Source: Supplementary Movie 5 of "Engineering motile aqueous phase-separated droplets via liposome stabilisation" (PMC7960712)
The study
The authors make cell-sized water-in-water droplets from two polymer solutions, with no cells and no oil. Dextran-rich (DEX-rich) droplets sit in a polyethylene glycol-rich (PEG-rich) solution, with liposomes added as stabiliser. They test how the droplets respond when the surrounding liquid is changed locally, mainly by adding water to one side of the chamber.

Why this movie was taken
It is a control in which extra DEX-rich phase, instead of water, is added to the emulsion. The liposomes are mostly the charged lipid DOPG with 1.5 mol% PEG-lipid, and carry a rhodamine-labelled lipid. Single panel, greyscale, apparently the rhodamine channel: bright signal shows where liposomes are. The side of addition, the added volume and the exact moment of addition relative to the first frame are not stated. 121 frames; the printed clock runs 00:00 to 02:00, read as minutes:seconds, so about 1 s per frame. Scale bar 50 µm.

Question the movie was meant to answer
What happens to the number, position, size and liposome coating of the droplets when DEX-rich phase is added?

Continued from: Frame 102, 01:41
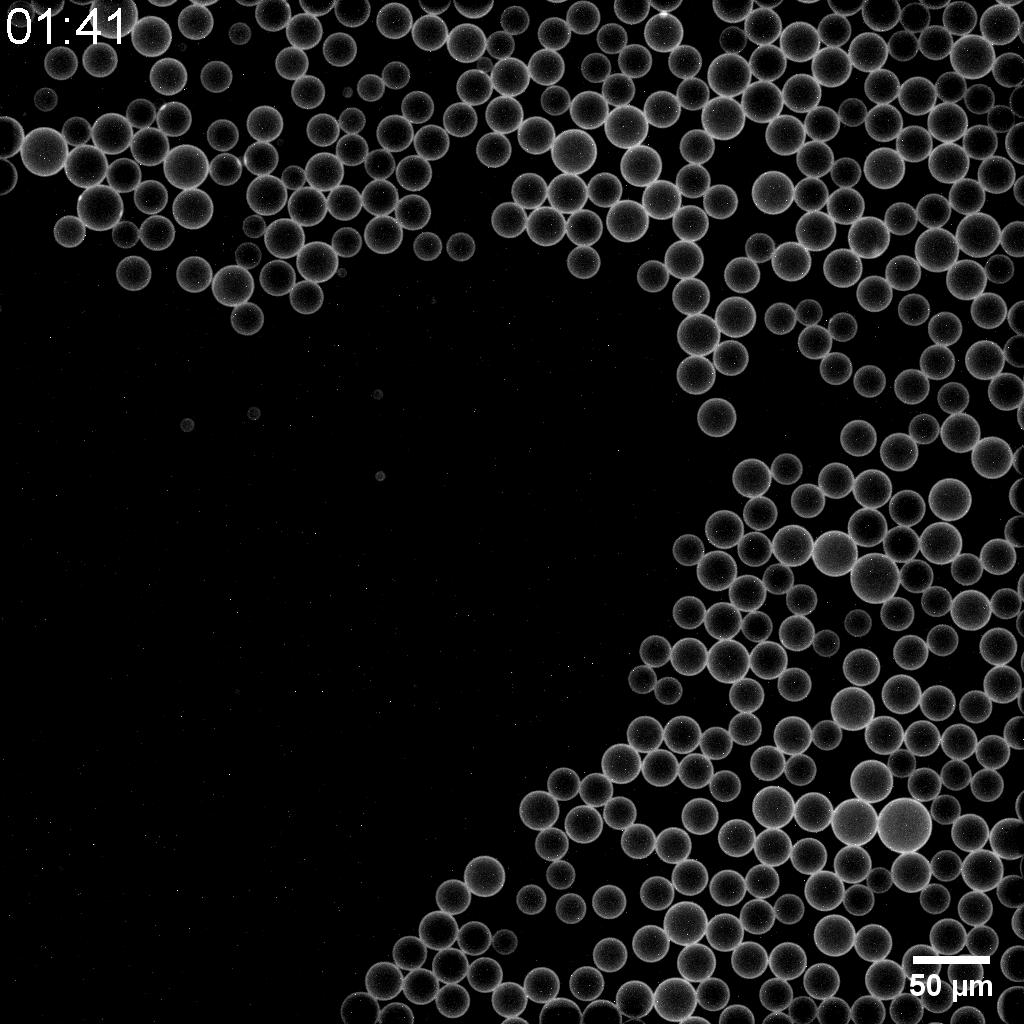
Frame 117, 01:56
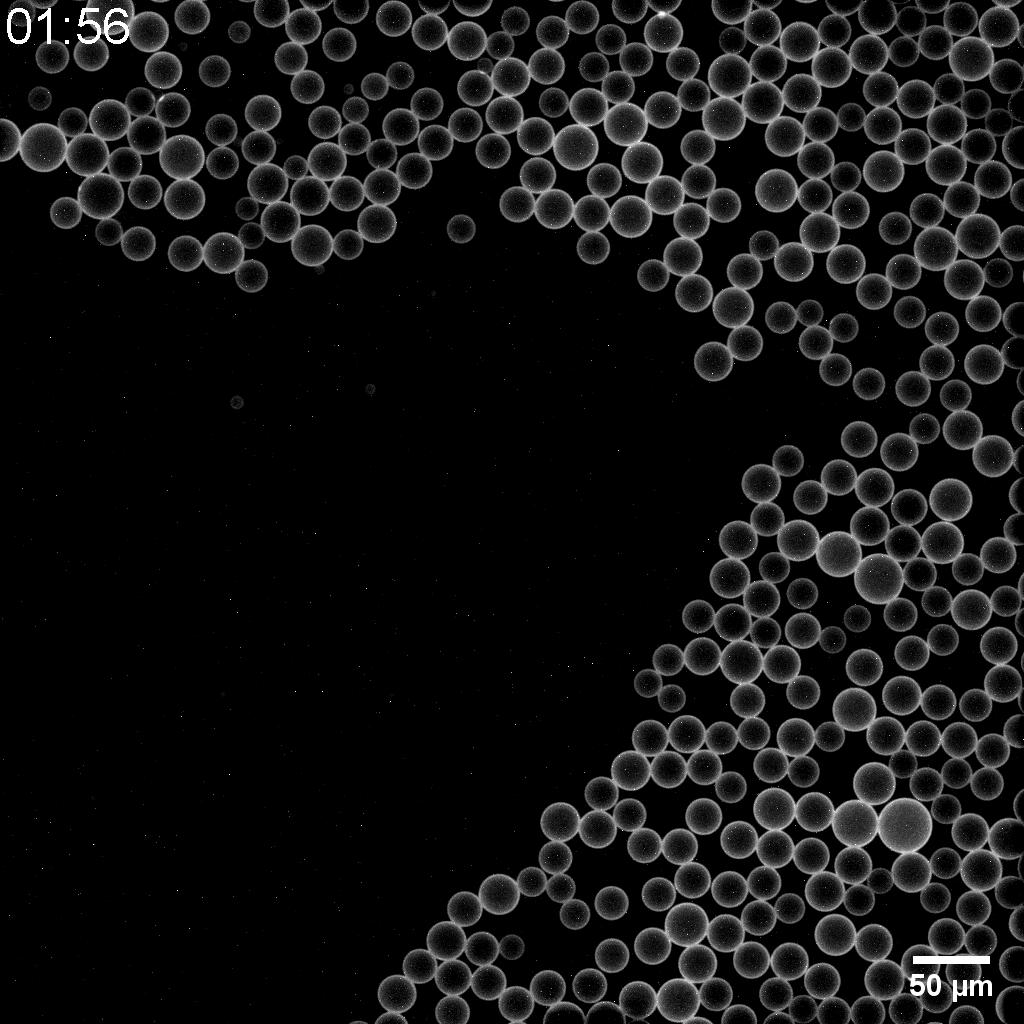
The emulsion is still losing individual droplets without coarsening, and the small droplets in the clearing are going too. Of four tiny, dim droplets there, one is gone by 01:50 and another by 01:51, far apart and touching no visible droplet. They may have fused with out-of-plane DEX-rich liquid or left focus; if they are fusion remnants, some do not last.

The clearest test is an isolated pair below the upper cluster. One member is present at 01:53 and gone at 01:54, while the other keeps its size and barely moves. A merger would have enlarged the survivor, so the lost volume went elsewhere. The tip of the chain beside the clearing also disappears at 01:54, and a roughly 22 µm droplet just behind the upper edge is gone by 01:56, its touching partners unenlarged.

Surviving edges retreat by up to about 28 µm, their liposome rims apparently continuous. The deep crowd barely shifts. The added DEX-rich phase is a plausible sink and source of flow, but neither it nor any fusion intermediate is visible.

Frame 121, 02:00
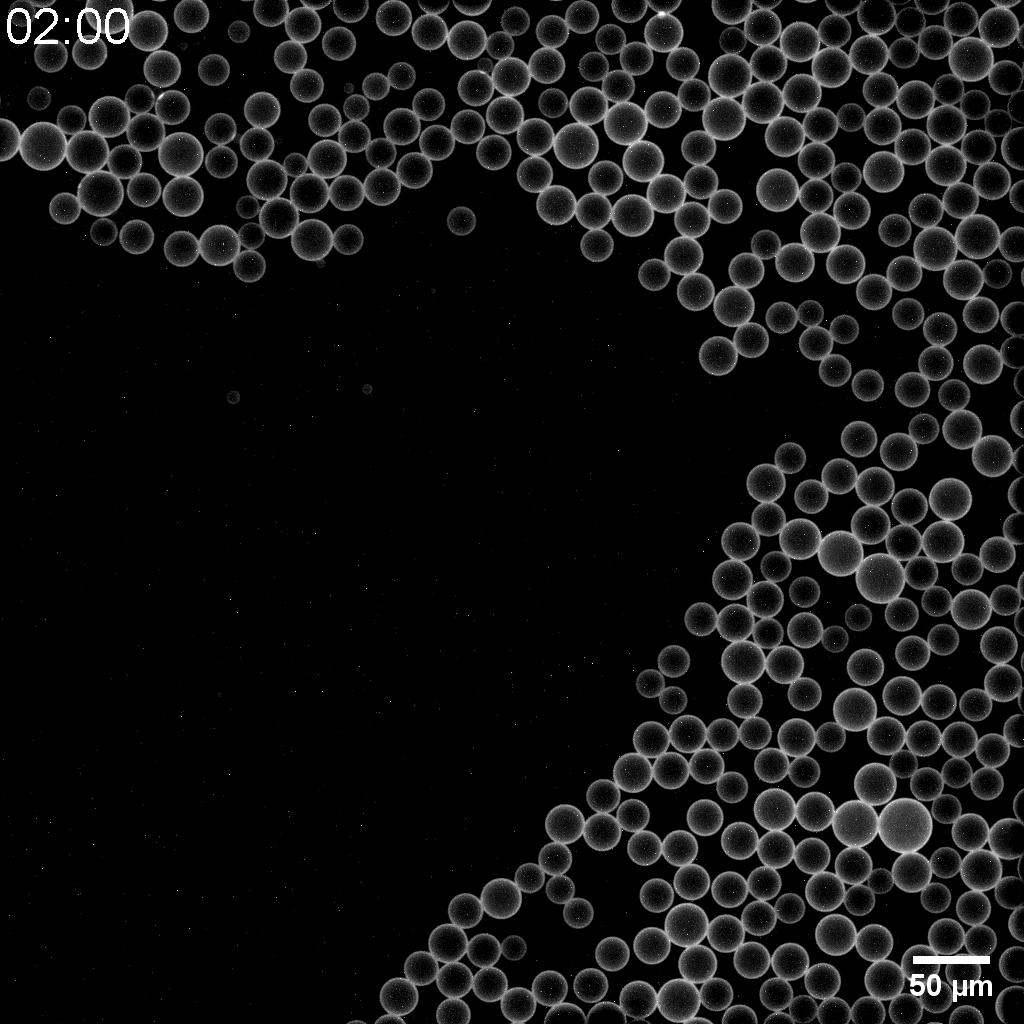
The emulsion ends the movie still losing whole droplets, at least four in four seconds. In the upper cluster, one about 25 µm across dims without shrinking at 01:59 and is gone by 02:00, repeating the behaviour near 00:47 and again fitting sudden emptying rather than dissolution. Two similar droplets vanish from the upper and lower edges, leaving their neighbours unenlarged. A fourth, about 21 µm across and touching nothing in this plane, disappears behind the lower edge by 01:59, so its volume probably went above or below.

Surviving edge droplets retreat up to about 7 µm, and two tiny droplets remain in the clearing.

Overall, adding DEX-rich phase accompanies a fall of roughly 35–40% in droplets in the field and outward displacement of those beside the clearing, while survivors keep their size and continuous rhodamine-lipid rims. The rims are still equally bright all round, even on displaced droplets, so the liposomes have not gathered at one end and the droplets are probably carried rather than self-propelled. The liposome coat thus resists visible droplet–droplet merging, but perhaps not fusion with bulk DEX-rich liquid. That fusion is still inferred; a depth view would be needed to exclude defocus.

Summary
This cell-free emulsion holds dextran-rich droplets in a PEG-rich solution. Liposomes collect at the low-tension interface and form a particulate coat, and repulsion between the charged, PEGylated coats probably stops droplets from merging. At 00:00 hundreds of coated droplets, mostly 13–26 µm across, touch without coalescing. From the first seconds whole droplets vanish, most within about a second, while their neighbours keep their size (00:15). Losses are heaviest beside the droplet-poor region, which they widen through 00:43 and 01:11, but scattered droplets also go deep in the crowd throughout, at about 3–4% per 15 s from 00:15 onward. Surviving edge droplets retreat outward, upper clusters one way and lower chains another, as expected if flow spreads from the clearing. At 02:00 most of the deep crowd is in place and losses continue. The most likely route is fusion with DEX-rich liquid out of plane, probably an underlying layer because that phase is denser (dextran takes up less volume per gram than PEG, PMC6465328). Neither the layer nor the fusion is visible.

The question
The movie answers this partly. Number: droplets in the field fall by roughly 35–40%; about 160 of the larger ones can be followed to an abrupt disappearance inside the field, and others probably left across its borders (00:00, 00:30, 01:11, 02:00). Position: droplets beside the clearing move outward by tens of micrometres while deep ones barely shift (01:11 against 02:00). Size: the median stays near 20 µm, and no loss was found to yield an enlarged neighbour. Coating: rims stay continuous, undimmed and equally bright all round. In the paper's Movie 1 of upward droplet motion, liposomes instead gather into caps at one end of moving droplets; no cap or tail forms here, so the displacement looks like passive transport. In the PEG-rich addition movie, a much more tightly packed emulsion shows no net shift above about 0.5 µm in two minutes, so losses and retreat did not follow every addition, though the different packing limits the comparison. The movie does not show where lost droplets went, since one plane cannot fully separate fusion from defocus. Nor can it tie the losses firmly to the added phase: its arrival is unmarked and the droplet-poor side already exists at 00:00.

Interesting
First, coated droplets touch for tens of seconds without merging, yet whole droplets vanish, even deep in the crowd. The coat may block fusion only when both surfaces are coated. I am fairly confident of the selectivity, less of the cause. Fluorescent dextran and fast z-stacks would show where the volume goes, and liposome-loaded added phase would test whether coating both sides prevents it.

Second, lost rims leave little lipid in plane, only occasional specks at contacts. Liposomes may be carried onto an out-of-plane interface or dispersed in bulk liquid. This is uncertain; summing rhodamine signal through depth would test it.

Third, by 02:00 edge droplets line the clearing in nearly continuous chains. Outward flow may be compacting them, with depletion attraction or coat adhesion holding them together. I am confident of the arrangement, but not its cause. Tracer beads would map the flow, and adding PEG-rich phase at the same rate to an equally sparse emulsion would separate flow from DEX-specific effects.

